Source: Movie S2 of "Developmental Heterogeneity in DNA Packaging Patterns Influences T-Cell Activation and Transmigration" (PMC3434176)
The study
The authors isolate cells from mouse bone marrow, thymus and spleen, representing different stages of T-cell development, and examine the physical properties of the nucleus and how DNA is arranged inside it.

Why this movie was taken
It is one of three matching movies (bone marrow cell, thymus cell, naïve T-cell) used to measure the nuclear boundary over time. This one shows the nucleus of a live cell isolated from the thymus of an H2B-EGFP transgenic mouse; the EGFP-tagged histone labels chromatin. No treatment is mentioned. The images were thresholded and made binary: the black shape is the H2B-EGFP nucleus, white is background, and no internal detail or brightness information remains. Single panel, 150 frames; the printed clock runs from 0.00 to 889.53 s, so about 6 s per frame. Scale bar 5 µm. Whether each frame is a single plane or a projection is not stated.

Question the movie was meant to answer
Does the outline of a thymus cell nucleus change over about 15 min, and if so how much, how fast and where along the boundary?

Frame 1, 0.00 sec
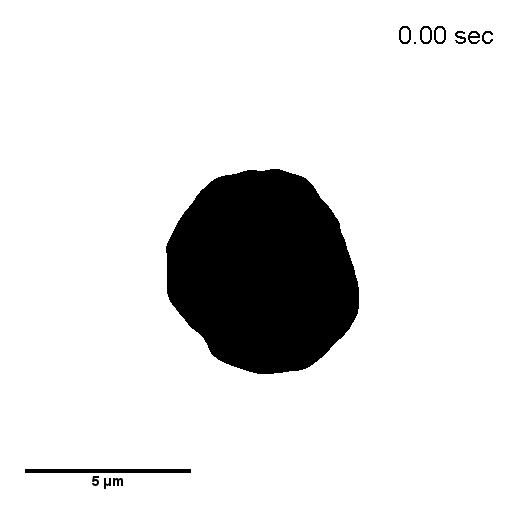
This is the interphase-like nucleus of a live mouse thymus cell, most likely a developing thymocyte, outlined by H2B-EGFP built into its nucleosomes. Chromatin fills most of a lymphocyte's nucleus, so the edge of the histone signal approximates the nuclear envelope, although the membrane and lamina are not labelled.

In other cells, nuclear shape reflects a balance of forces. Lamins and compact chromatin stiffen the nucleus. Actomyosin and microtubules, partly coupled through LINC complexes, push and pull on it, while osmotic pressure keeps it inflated. Lymphoid cells generally have little lamin A/C, so their nuclei are often compliant. Thymocytes are still differentiating, and the movie asks whether forces in the cell can visibly deform this boundary over 15 minutes, and whether they do so locally or all round.

At the start the nucleus is compact, in one piece and nearly round, about 5.8 by 6.2 µm. Its contour is not smooth: a shallow indentation lies on the lower flank, one side is flattened and there are gentle corners between. That suggests a boundary under uneven load or with uneven stiffness, but one outline cannot separate fixed shape from motion. The straightest stretch could partly come from cropping or thresholding.

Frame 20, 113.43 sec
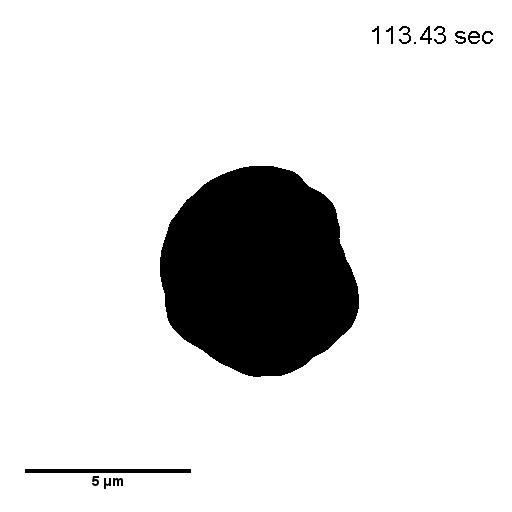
The thymocyte nucleus is deforming locally within tens of seconds, so its starting irregularities are not a fixed shape. The lower-flank indentation fills by about 36 s, while a notch forms on the upper-right shoulder; it is sharpest at about 78-95 s, though only some 0.15 µm deep. On the opposite flank, a blunt bulge with a hollow above it persists past 95 s and has rounded out by 113 s. The right flank caves in most, from under 0.1 to nearly 0.3 µm within one 6 s step to 107 s, and is already half refilled at 113 s.

The shoulder notch and opposite bulge both shift counterclockwise by roughly 15° late on, so some rotation is plausible, but rotation alone would not erase one hollow and create another. The outlined area rises by about a tenth, from 27.5 to 30.6 µm² by 48 s, then falls back to about 28-29 µm². That argues against lasting swelling and suggests tilt or movement through the image plane contributes. Changing cytoskeletal forces on a compliant envelope are still probable. The flat edge noted earlier is unlikely to be a fixed crop, because it disappears and the nucleus now extends beyond it.

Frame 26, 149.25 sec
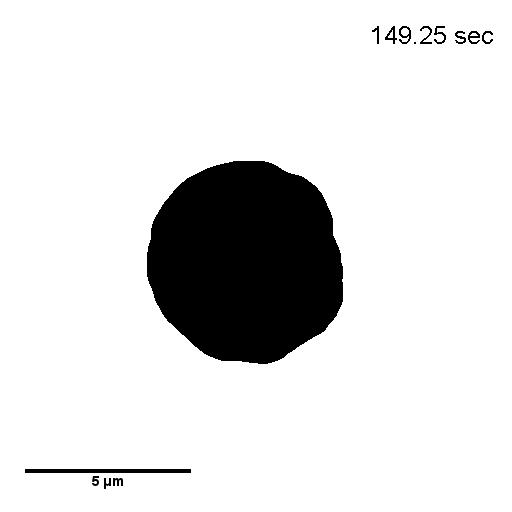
The thymocyte nucleus is relaxing its deepest deformation: the broad hollow in the right flank has shallowed markedly by about 125-131 s, leaving only a small kink. A separate notch on the lower left flank sharpens at 119 s and is gone by about 131 s, so small indentations here last only a few frames. Recovery this quick suggests a compliant yet elastic boundary that springs back, probably through chromatin, lamina and internal pressure, when a local load eases.

The upper shoulder notch and the right-flank kink persist in nearly the same place relative to the nuclear centre, which weakens the idea of steady rotation and hints at longer-lived loads or soft spots there. The nucleus itself moves in two steps of about 0.4 µm, upward by 131 s and then leftward; nuclear movement, cell movement and stage drift cannot be told apart. In the last interval its lower end flattens and the adjacent lower right flank becomes more hollow, but one frame cannot show whether this will last.

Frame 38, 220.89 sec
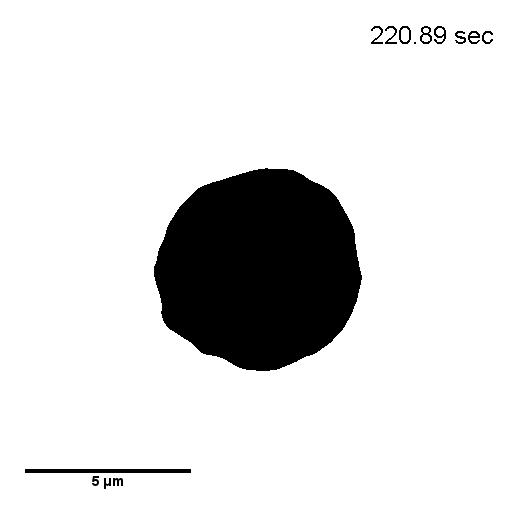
The thymocyte nucleus keeps remodelling its boundary piece by piece, and the most deformed region passes from the right flank to the lower left. The flattened lower end, left open last time, persists and dents slightly by 173 s, then rounds out by 185 s as the hollow beside it fades. The right-flank kink lasts to about 185 s and is almost straight by 197 s, so a load or soft spot there probably held for a minute or more before easing. From 173 s a blunt corner appears on the left, and by 221 s shallow hollows flank a lobe below it.

Between about 185 and 209 s the left corner and upper shoulder notch both shift clockwise by roughly 10-20°, opposite to the earlier shift, so slight rocking is plausible. The nucleus also moves back and forth by about half a micrometre. It ends near 6.3 by 6.1 µm, within its earlier range, consistent with redistributed forces rather than swelling, although tilt or out-of-plane movement remains possible.

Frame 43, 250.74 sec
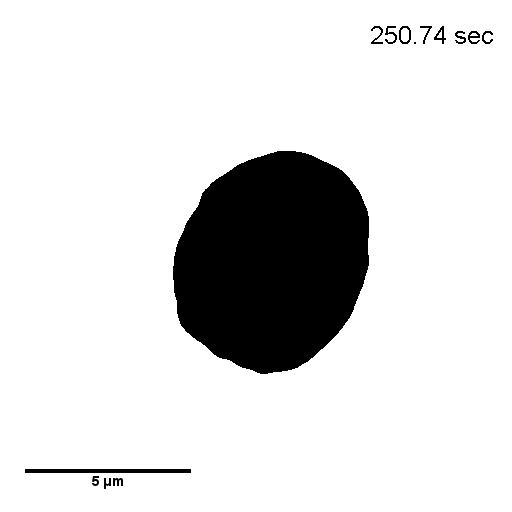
The thymocyte nucleus is now changing shape as a whole, elongating into an oval as its earlier local dents soften. The nucleus goes from nearly round (6.3 by 6.1 µm) to roughly 6.8 by 5.6 µm along a tilted axis. It lengthens and narrows over several frames while its outlined area stays near 30 µm², so this looks like redistribution rather than swelling.

The upper shoulder notch sharpens at about 227-233 s and is nearly gone by 251 s. The hollow above the lower-left lobe is deepest at 239 s and mostly relaxed 6 s later, but the lobe persists as a blunt corner. Probably an uneven squeeze or pull from the cytoskeleton is deforming the whole nucleus, perhaps drawing slack envelope taut. An ovoid nucleus tilting could give the same outline.

The nucleus also shifts about half a micrometre toward the upper right, mostly after 239 s, overlapping the late smoothing, so one force might drive both, although cell or stage movement could also explain the shift.

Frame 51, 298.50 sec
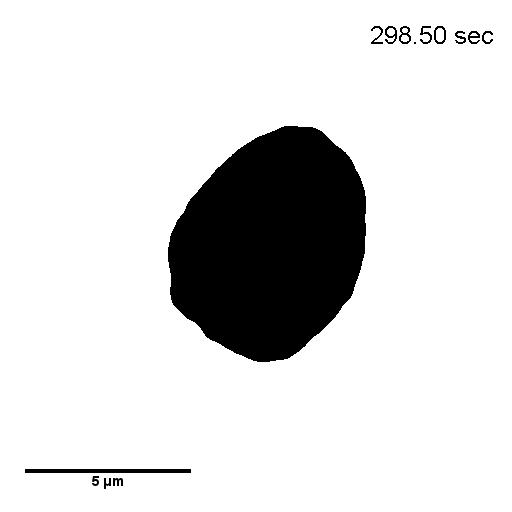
The thymocyte nucleus keeps its elongation while its long axis swings, then stretches further. By 269-275 s the long axis has tilted about 15° clockwise, which makes the oval look broader across and less tall, yet along its own axes it is still about 6.8 by 5.75 µm. By 287-293 s the axis has swung back and the nucleus has lengthened to about 7.2 by 5.6 µm, its upper left flank flattening to leave an egg shape. So the uneven load on the whole nucleus seems to be held and then to increase, while its direction rocks. Outlined area creeps from 30.6 to 31.6 µm², too little to explain the lengthening by swelling, although tilt could mimic it.

The boundary is otherwise smooth. Dents above the lower-left lobe at 269 s, on the right flank at 281-293 s and at the lower left at 299 s are only about 0.08 µm deep, hardly more than flicker of the outline and much shallower than the earlier ones. That fits my idea that elongation draws slack envelope taut.

Between 293 and 299 s the nucleus moves about 0.4 µm with little change in overall shape, so cell or stage movement is as plausible as nuclear movement.

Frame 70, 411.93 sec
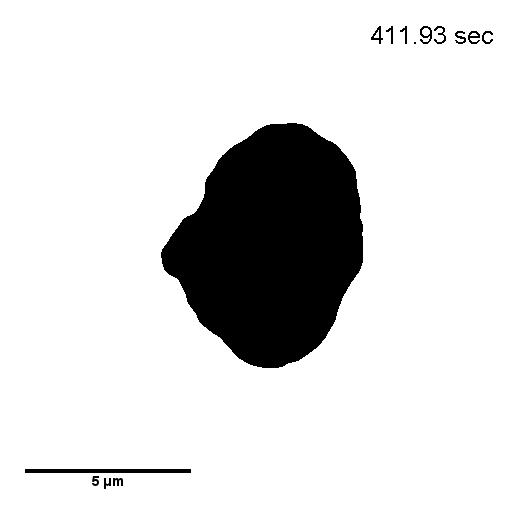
The thymocyte nucleus now pushes out a discrete lobe, its strongest local deformation so far. The upper left flank caves in by 334 s and is nearly 0.3 µm deep at 352 s, when a small knob begins to show on the left; by 364 s the older lower-left corner has flattened. By 376 s the knob is a blunt beak. It is broader at 394 s but still there at 412 s, extending about 0.7 µm beyond the hollows on either side, the deeper one above.

H2B-EGFP outlines the lobe, so chromatin occupies it rather than empty envelope. Area stays near 31 µm², which again argues against swelling, while the nucleus reaches about 7.4 by 5.5 µm, its most elongated yet. Cytoskeletal indentation beside the lobe might squeeze chromatin outward, or a LINC-coupled pull might draw it out. A bulge through locally weak lamina is also possible.

The lobe's persistence for about 54 s qualifies my quick spring-back reading: some deformations are held. Loading is probably not confined to one side: a notch up to 0.2 µm deep comes and goes on the opposite shoulder at about 352-382 s, and the lower right flank is hollow from 400 s.

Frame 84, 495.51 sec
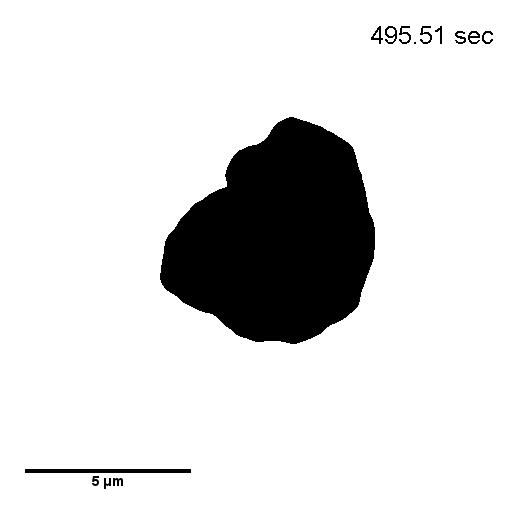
The thymocyte nucleus absorbs its beak into a broad left lobe and folds inward above it. The beak stays distinct to about 430 s. By 442 s the hollow beneath it has filled, and by 454 s the lobe is wider and blunter, so chromatin probably spread into the space beside it rather than simply springing back.

The upper left hollow eases by 442 s, then deepens into a narrow cleft by 484 s, about 0.4 µm deep and held at 496 s. A rounded knob, with a shallower dent above it, now separates the cleft from the nuclear tip. Such a narrow infolding suggests focused actomyosin or microtubule pressure, perhaps near the centrosome, or slack envelope creasing; neither is labelled.

The lower right hollow also proves lasting: it stays 0.1-0.2 µm deep for over a minute, moving up the flank, then is pushed out between 478 and 490 s as the cleft opposite deepens. The two indentations travel in opposite senses around the nucleus, so rotation does not explain them. Meanwhile the nucleus shortens from 7.4 to 6.8 µm and widens from 6.1 to 6.5 µm. Its area remains about 30-31 µm² and it stays in one piece, so nothing suggests lasting shrinkage or fragmentation, although tilt could contribute.

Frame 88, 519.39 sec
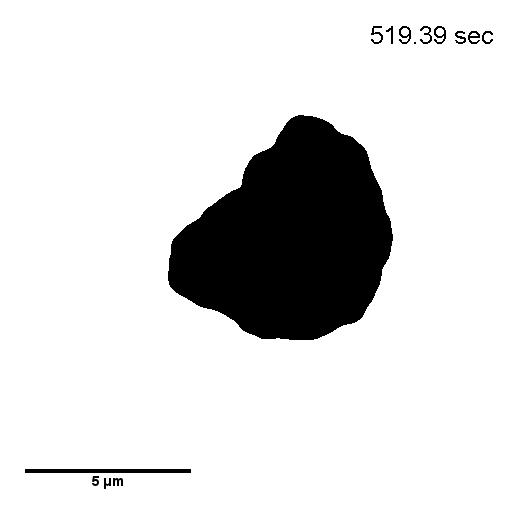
The thymocyte nucleus opens its narrow cleft into a broader, shallower hollow, so the inward load on its upper left flank seems to ease at one point and spread along the side. The cleft is deepest, almost 0.5 µm and with a slight overhang, at 501 s. By 507 s it has become an obtuse step, while the formerly rounded edge of the left lobe flattens beside it. By 513-519 s it is only about 0.35 µm deep, but the hollow spans more of the flank and leaves the nucleus tapering leftward. A slack crease alone explains the spreading less well, and a broader cytoskeletal push, or tension along that side, is plausible; partial elastic recovery of the fold is possible too.

The opposite flank moves outward by about 0.3 µm between 507 and 513 s while the lobe tip barely moves, widening the nucleus to about 6.8 µm. Its area stays near 31 µm², so contents may be shifting away from the indented side, although tilt remains possible. Both edges then shift the same way, which could be cell or stage movement. Dents on the upper right shoulder stay under 0.1 µm and come and go from frame to frame, so I do not read them as a new load.

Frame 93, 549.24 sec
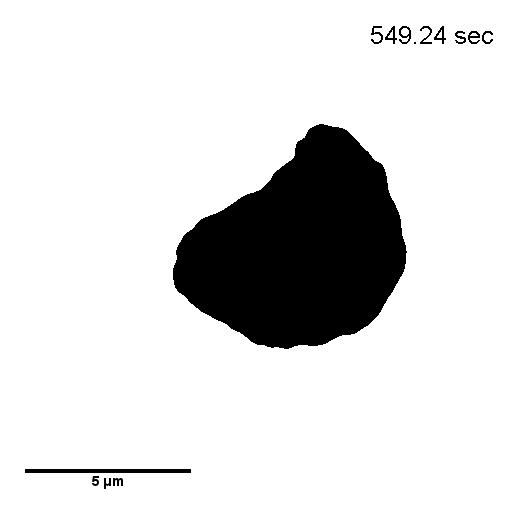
The thymocyte nucleus draws its upper left knob in flush with the neighbouring hollow, turning a stepped flank into one broad concavity between the left lobe and the nuclear tip. The knob still stands out at 531 s but is nearly flattened 6 s later. By 549 s, allowing for a shift of the whole nucleus of roughly 0.3-0.4 µm, that flank lies about half a micrometre further in where the knob stood, with only a small step left near the tip.

This strengthens the idea of a load spread along the flank rather than a single crease. Probably a cytoskeletal push, or the cell cortex or a centrosome-associated organelle pressing there, displaces chromatin: the upper side of the left lobe fills outward and the hollow beneath it straightens, while area stays near 31-32 µm². Elastic retraction of the knob or tilt could also contribute.

On the other side of the tip, a shallow dent about 0.1 µm deep appears on the right flank at 537 s and is still there, slightly fainter, at 549 s. It is close to the size of outline flicker, but its repeated place makes a weak waist below the tip plausible. Other changes remain small.

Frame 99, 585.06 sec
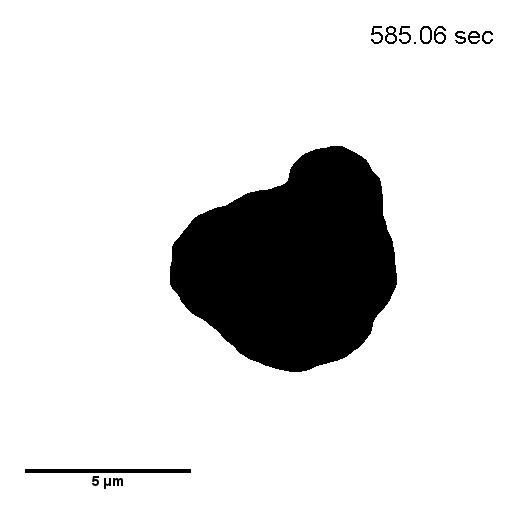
The thymocyte nucleus now gathers the broad hollow on its upper left flank into one tight notch at the base of the nuclear tip. The tip rounds into a lobe nearly 3 µm across, which starts to stand out by 561-567 s and stays distinct to 585 s. Meanwhile the flank between notch and left lobe fills out, and a gentler waist remains on the tip's opposite side. My spread-load reading therefore held only briefly: probably the push along the flank eased while inward force persisted at the notch. An actomyosin constriction around the tip's base could produce both the notch and the waist, although a softer envelope hinging there is also possible.

The lobe carries H2B-EGFP and area stays near 31-32 µm², so chromatin is probably being redistributed rather than the nucleus swelling. A separate lower right indentation persists from about 561 s. The tip and lower end both shift about 0.7 µm downward, but the left lobe hardly does, so slight clockwise rotation or tilt may contribute.

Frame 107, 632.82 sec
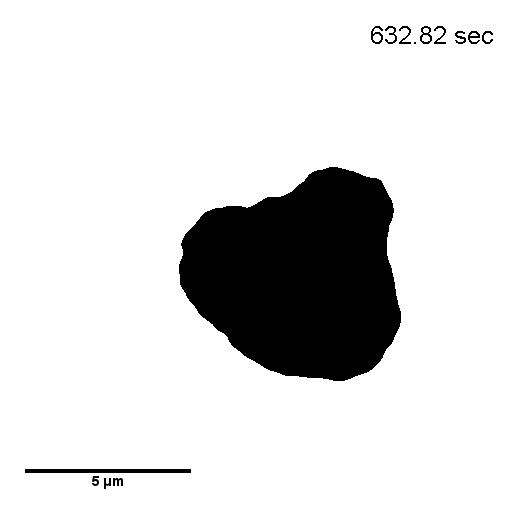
The thymocyte nucleus is drawing its tip lobe partly back into the main body, and the two sides of the lobe's base change independently. The upper left notch stays sharp through 615 s, is shallower at 627 s and opens into a stepped slope by 633 s. Over the same period the waist opposite becomes a hollow about 0.3 µm deep, lying roughly 1 µm lower on that flank. My idea of one actomyosin ring around the base is therefore weaker; separate cytoskeletal loads, or bending of a soft region, fit better.

The nucleus shortens from 6.8 to 6.4 µm while its area stays near 31-32 µm², so chromatin is probably returning to the body, although tilt could also lower the lobe. The left lobe separates from the flank by a shallow dent at 627-633 s. The lower end broadens toward the right, against simple clockwise rotation. The earlier lower right indentation is mostly gone by 603 s, while a small dent on the lower end persists at 609-627 s and then relaxes.

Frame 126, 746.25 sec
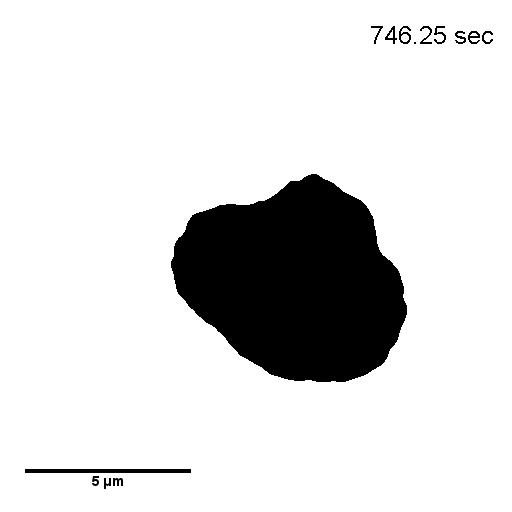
The thymocyte nucleus is holding one inward fold on its right flank while it remodels the chromatin-filled regions on either side. The hollow left at 633 s tightens into an angular corner by 692-710 s and stays within a few tenths of a micrometre of the same place to 746 s, nearly two minutes. It ends as a shallower step because the tip lobe above it draws in by about 0.6 µm and the flank below bulges outward, not because the fold springs back. A lasting cytoskeletal load could pin this site, as could a locally soft hinge in the lamina.

The tip's retraction was not steady: the notch on its upper left sharpens again at 651 s, comes and goes as a step, then opens into a smooth slope by 746 s. The tip ends narrower and more peaked as the nucleus widens from 6.7 to 7.1 µm. With little apparent change in area, chromatin is probably shifting from lobe to body, although tilt could contribute.

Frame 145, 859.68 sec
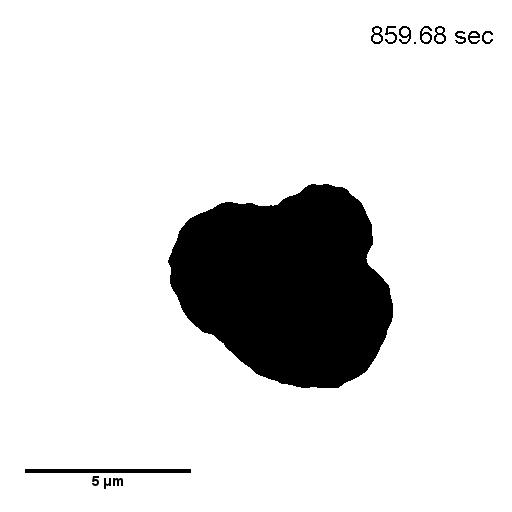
The thymocyte nucleus keeps its right-flank fold and then drives it deeper at close to the same site. The fold eases to its shallowest, an open corner about 0.2 µm deep, at 800-812 s, sharpens abruptly to almost 0.4 µm by 824 s and gains an overhanging edge by 842 s. At 860 s it is roughly 0.45 µm deep, about twice the depth at 746 s, and this deeper state has been held for some 35 s.

The fold never disappears in between, so this looks like one lasting indentation under a load that slackens and rises again, or a soft hinge that bends further when load increases. The flank below draws in by about 0.4 µm, partly because the nucleus shifts the same way, and the tip becomes a rounded, chromatin-filled lobe again, so its drawing-in has partly reversed. Actomyosin or microtubules probably supply the push, though tilt could contribute.

A small knob, about 1.5 µm wide, caps the tip at 764-782 s and is mostly absorbed by 800 s, and a hollow on the lower end up to about 0.15 µm deep lasts only from about 794 to 818 s, so brief local changes continue beside the long-lived fold. Outlined area falls slightly, from about 31.4 to 30.3 µm².

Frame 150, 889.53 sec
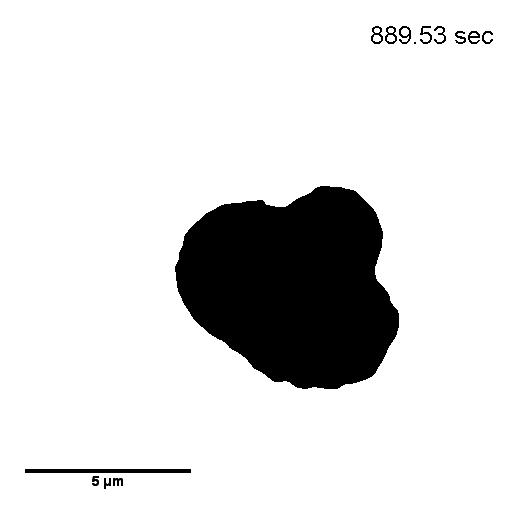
The thymocyte nucleus is holding its three-lobed shape, with most boundary motion now small. The right-flank fold stays about 0.4-0.5 µm deep, apart from a shallower single frame at 872 s, and opens from a sharp cleft into a wider bay. Its deep state has thus lasted about 65 s, on a fold that has stayed on this flank for over four minutes. It shifts right roughly with the nucleus, which moves about 0.2 µm, consistent with a soft hinge in the envelope or a load attached to it; movement of the whole cell would look the same.

The upper left hollow also holds at about 0.4 µm, so the tip keeps indentations on both sides. Small nicks on the lower left are no larger than frame-to-frame flicker, over a shallow concavity that was already there.

Over 15 minutes, a nearly round nucleus has become lobed while its outlined area ended only about a tenth larger. Many dents lasted seconds, but folds and lobes near the tip lasted a minute or more, suggesting a compliant nucleus under shifting, probably cytoskeletal, forces. Neither those forces nor the lamina were measured, and tilt remains possible.

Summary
A thymocyte nucleus behaves here as a compliant, chromatin-filled body whose boundary keeps changing, probably under shifting cytoskeletal loads resisted by lamina, chromatin and internal pressure. None of these forces or structures was labelled; the thresholded H2B-EGFP outline reports only where chromatin extends.

The nucleus starts nearly round, about 5.8 by 6.2 µm. Until about 220 s, shallow dents form and fill around it, mostly 0.1-0.15 µm deep, the largest nearly 0.3 µm. It elongates by 251 s, keeps that elongation while its long axis rocks, and stretches to about 7.2 by 5.6 µm by 293 s. From about 334 s the upper left flank caves in and a chromatin-filled beak forms, later merging into a broad left lobe. A narrow cleft appears there by 484 s, spreads into a concavity by 549 s, then tightens at the tip's base by 585 s. A right-flank waist, faint from about 537 s, becomes a fold 0.3 µm deep by 621-633 s, eases to 0.2 µm by 800-812 s and deepens to 0.4-0.5 µm from 824 s. The nucleus ends three-lobed, about 6.8 by 6.1 µm. Its outlined area is 28-30.6 µm² for most of the first four minutes, about 30-32 µm² thereafter and 30.4 µm² at the end.

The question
Yes, this thymocyte's nuclear outline changes substantially within 15 minutes; compare 0, 251, 496, 633 and 890 s. Early dents are 0.1-0.3 µm deep, the later folds 0.3-0.5 µm, and the beak stands out by about 0.7-0.8 µm. The right flank can cave in by 0.2 µm within 6 s (101-107 s), the upper left flank moves inward about half a micrometre in 18-30 s (519-549 s), and lobes develop over minutes. Measured about its centre, the boundary moves by 0.06 µm (root mean square) in 6 s, 0.28 µm in 2 min and 0.38 µm in 4 min. Early changes are scattered; later, the largest gather on the upper left flank and the right flank below the tip.

The matching movies show that this is not just outline flicker. The naïve T-cell nucleus varies by only 0.035-0.04 µm at any interval, has no concavity deeper than about 0.1 µm and hardly moves, while the bone marrow nucleus changes about as much as this one. Dents under 0.1 µm here should therefore not be trusted singly. The answer is clear for this outline but partial for the nucleus: each stage is one cell, tilt or focus changes could contribute, and the cause is not shown.

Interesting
1. The right-flank fold stays for more than four minutes, slackening to half its depth and then deepening at close to the same site. This could mark a soft hinge or a lasting load that varies. I am confident of the persistence, unsure of the cause. Early T-cell stages are described as having little or no lamin A/C [PMC2853576], so lamin B1 would be the layer to image, with actin and centrosome in 3D. In mesenchymal stem cells, inhibiting myosin produced nuclear invaginations that microtubule disruption reversed [PMC10076026]; the same pair of treatments could test which system indents a thymocyte nucleus.

2. The nucleus moves from brief, scattered dents to lasting lobes. The cell may have polarised or begun migrating, or imaging stress may have altered it. The shift is clear, its meaning uncertain. The steady naïve nucleus makes a general imaging effect less likely, but not one specific to this cell. Membrane imaging with lower light doses, sparser sampling and many cells would test this.

3. Lobes fill with H2B-EGFP while area stays near 30-32 µm² after the early rise, suggesting chromatin is redistributed at nearly constant volume. My confidence is moderate, because area is not volume and the early rise of about a tenth may itself reflect tilt or focus. Fast 3D imaging with tracked chromatin loci could measure volume and show whether chromatin flows into lobes or the nucleus merely tilts.

